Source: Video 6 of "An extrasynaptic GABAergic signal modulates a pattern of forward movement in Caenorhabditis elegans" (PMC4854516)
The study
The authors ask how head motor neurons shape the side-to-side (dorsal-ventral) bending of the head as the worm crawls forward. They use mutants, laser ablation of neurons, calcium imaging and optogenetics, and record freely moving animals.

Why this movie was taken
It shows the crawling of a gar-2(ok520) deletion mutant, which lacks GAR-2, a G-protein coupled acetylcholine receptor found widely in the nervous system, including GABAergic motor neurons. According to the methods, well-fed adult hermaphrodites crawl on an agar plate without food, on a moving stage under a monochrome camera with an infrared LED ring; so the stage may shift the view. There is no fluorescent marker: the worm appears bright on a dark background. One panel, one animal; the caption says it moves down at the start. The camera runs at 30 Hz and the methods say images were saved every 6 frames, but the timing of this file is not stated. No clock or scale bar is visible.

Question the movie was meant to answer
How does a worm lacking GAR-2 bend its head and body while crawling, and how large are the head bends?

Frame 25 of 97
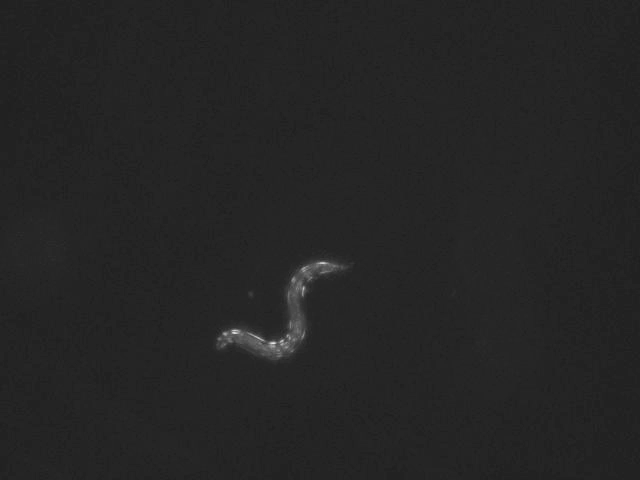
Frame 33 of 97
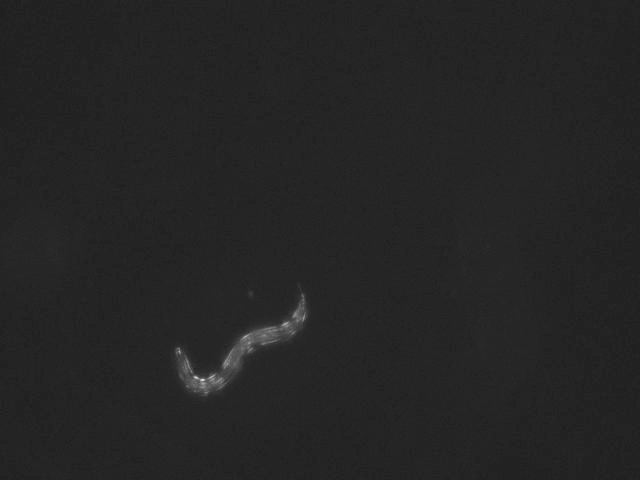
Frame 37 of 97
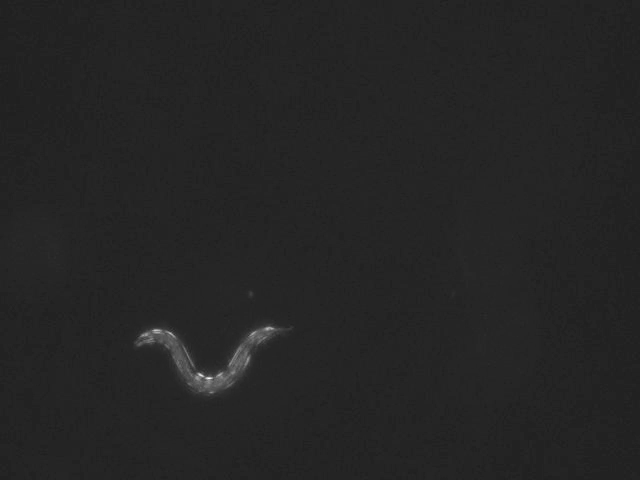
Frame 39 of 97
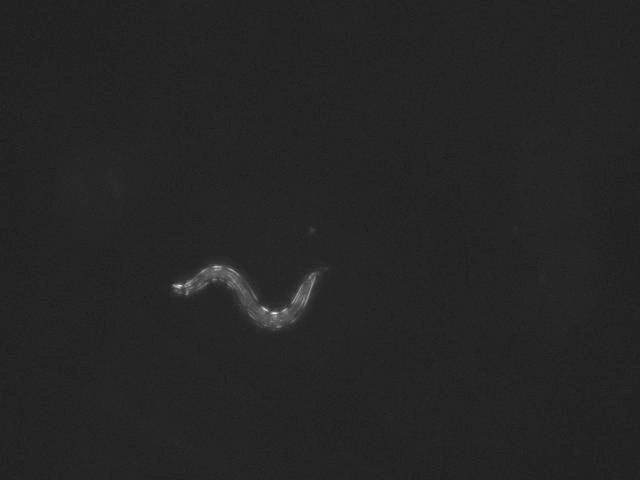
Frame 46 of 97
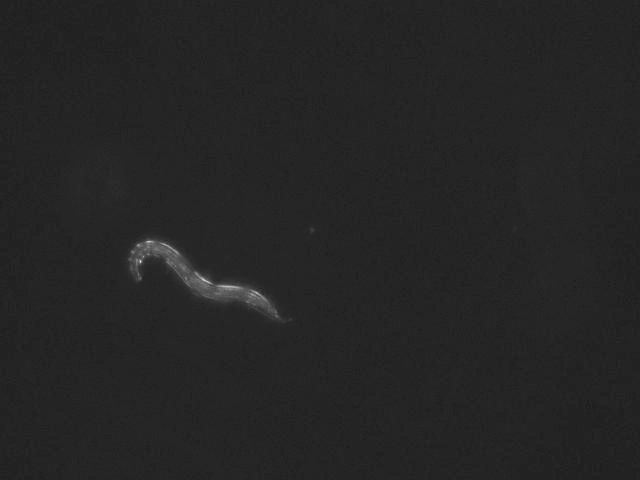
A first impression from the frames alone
Steering may come from which bends the body keeps, not from how far the head swings; the asymmetry reverses during a brief counter-turn. Seen: head swings are similar on both sides, yet the path curves steadily to one side. The bends that deepen the turn are often kept (frames 33-39, 61-69), while opposite ones flatten (27-33, 64-70, 76-82). Around frames 41-53 the pattern inverts: the inner-side bend at frame 42 is largely lost by frames 44-46, while the opposite hook of frames 46-47 is kept through frames 49-50. The body axis then swings from obliquely up-left back to leftward, a small turn the other way. By frames 88-97 the bends on the two sides are nearly equal and the travel direction changes little. Established: unequal opposite bends must turn a worm that follows its own track. Inference: the bias may be added behind the head by selective relaxation or slip, although steering is often attributed to head and neck motor drive. Whether loss of GAR-2 matters is unknown.

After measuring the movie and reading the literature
A worm's turn shows first in its head
In one crawling mutant worm the head bends equally sharply to both sides while the path curves, yet the bias that goes with the turn is already visible at the head, in curvature summed over time, and travels back along the body; a smaller side-dependent loss of bends just behind the neck is also seen.

First, what could not be tested: this is one gar-2 animal with its ventral side unknown, so neither a role for GAR-2 nor any neural cause can be judged. Two results also go against a simple head-only account, given below.

A crawling worm bends its head from side to side and each bend travels back along the body. The first reader saw this animal curve steadily although its head seemed to swing equally, and suggested that the bias is added behind the head, where some bends are kept and others relax.

The observation holds. With the midline traced in all 97 frames, the animal turns about 157 degrees right. Peak head curvature is equal on both sides (10.8 and 11.0, p=0.90). The bends named as kept or flattened are visible in the kymograph, and so is the counter-turn, 33-47 degrees.

The interpretation holds only in part. It is right that peak head bending does not predict the turn (r=0.12-0.30). But the bias is already at the head: its cycle-averaged curvature predicts midbody six frames later (r=0.83; no time shift of the data gave more than 0.54), and curvature summed over time at the head predicts rear heading change at r=0.87 over 15 overlapping pairs of bends, matching in both non-overlapping halves. Direction relative to the median agrees in 13 of 15 pairs at 8% of body length, 10 of 15 at 12%. The counter-turn passes the head at frames 37-43 and the rear at 48-59.

Against this, left bends lose more than right ones by 40% of body length (51% v 75% kept, p=0.010). This is not significant at midbody (p=0.20) and may be a standing local bend, but fading behind the head may contribute. Also, the neck at 25-30% correlates less well with heading (0.62-0.68) unless the first 20 frames are dropped.

Which bends survive follows how long the head holds them (rho 0.81, 16 bends), not their peak (0.12); coarse sampling may weaken peak. That the body filters brief bends is inference.

In four other movies, head-first bias is clear in one, partial in one, untestable in two. Head area predicts heading poorly in wild type (0.08) and the RMED/V-ablated animal (0.30). Hold time fails in the SMD-ablated one.

The source paper mentions the turn in a caption but excludes turns from analysis; its gar-2 figure shows amplitude only. Head-generated curvature that sets the trail is published. What remains is a modest lead needing many animals at a higher frame rate.

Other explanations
(a) Selective fading behind the head (first reader), about 20% as the main source, likelier as a secondary one. For: side difference in kept area at s=0.40 (0.51 v 0.75, p=0.010). Against: it is not significant at s=0.20 (0.86 v 0.87) or s=0.50 (0.62 v 0.72, p=0.20), so it could be a local standing bend near s=0.35-0.40, visible as a fixed band in the cycle-averaged kymograph, rather than a steering signal; and the head already predicts heading. Midbody's higher correlation with heading (0.90-0.95) is nearly circular in a worm that follows its track. (b) Lateral slip, about 5%: midlines overlay their earlier track with median RMS error 1.9 px for a 201 px worm, somewhat higher (2.4-2.6) in frames 27-33 and 41-49 than in 33-37 (1.3), so slight slip may contribute. (c) Sampling or tracing: about 5 frames per half cycle weakens single-frame peaks more than durations or areas, so the failure of peak may partly be noise. (d) Loss of GAR-2: cannot tell; one animal, dorsal and ventral not identified.

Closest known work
PMC3391229 (opened at passages): nearest. Head-segment curvature travels backwards without slip, with jumps in amplitude, wavevector and phase making turns. Same: the head sets the turn. Left as new: a per-bend comparison of head peak, hold time and area with what reaches midbody, in one animal. PMC6010301 (opened at passages): SMDD and TRP-1/TRP-2 in head steering; loss gives ventral circling; genetics of a lasting bias. PMC8560089 (opened at passages): head rhythm as a relaxation oscillator with unequal bending and unbending durations; steering was not in the passages returned. PMC7819614 (opened at passages): thermotaxis steering from dorsal/ventral neck motor balance. PMC4880447 (opened at passages): posture as undulation plus turning modes. The shallow-turn model of Kim et al. is known only as PMC3391229 cites it.

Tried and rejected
My first verdict, that the reader's interpretation fails outright and that its refuting condition is met, was narrowed: a side difference in loss appears at s=0.40, and midbody still correlates slightly better than the head (0.90-0.95 v 0.87). Midbody asymmetry as an independent predictor was set aside as nearly circular. Cycle averages in wild type and SMD-ablated were set aside because of reversals. A timing-only (sign) filter did not consistently beat curvature (bias r 0.17-0.75), so pure timing is not claimed. A side difference in head hold time is a trend (p=0.10). Not possible here: many gar-2 and wild-type animals with the ventral side scored, and any manipulation.

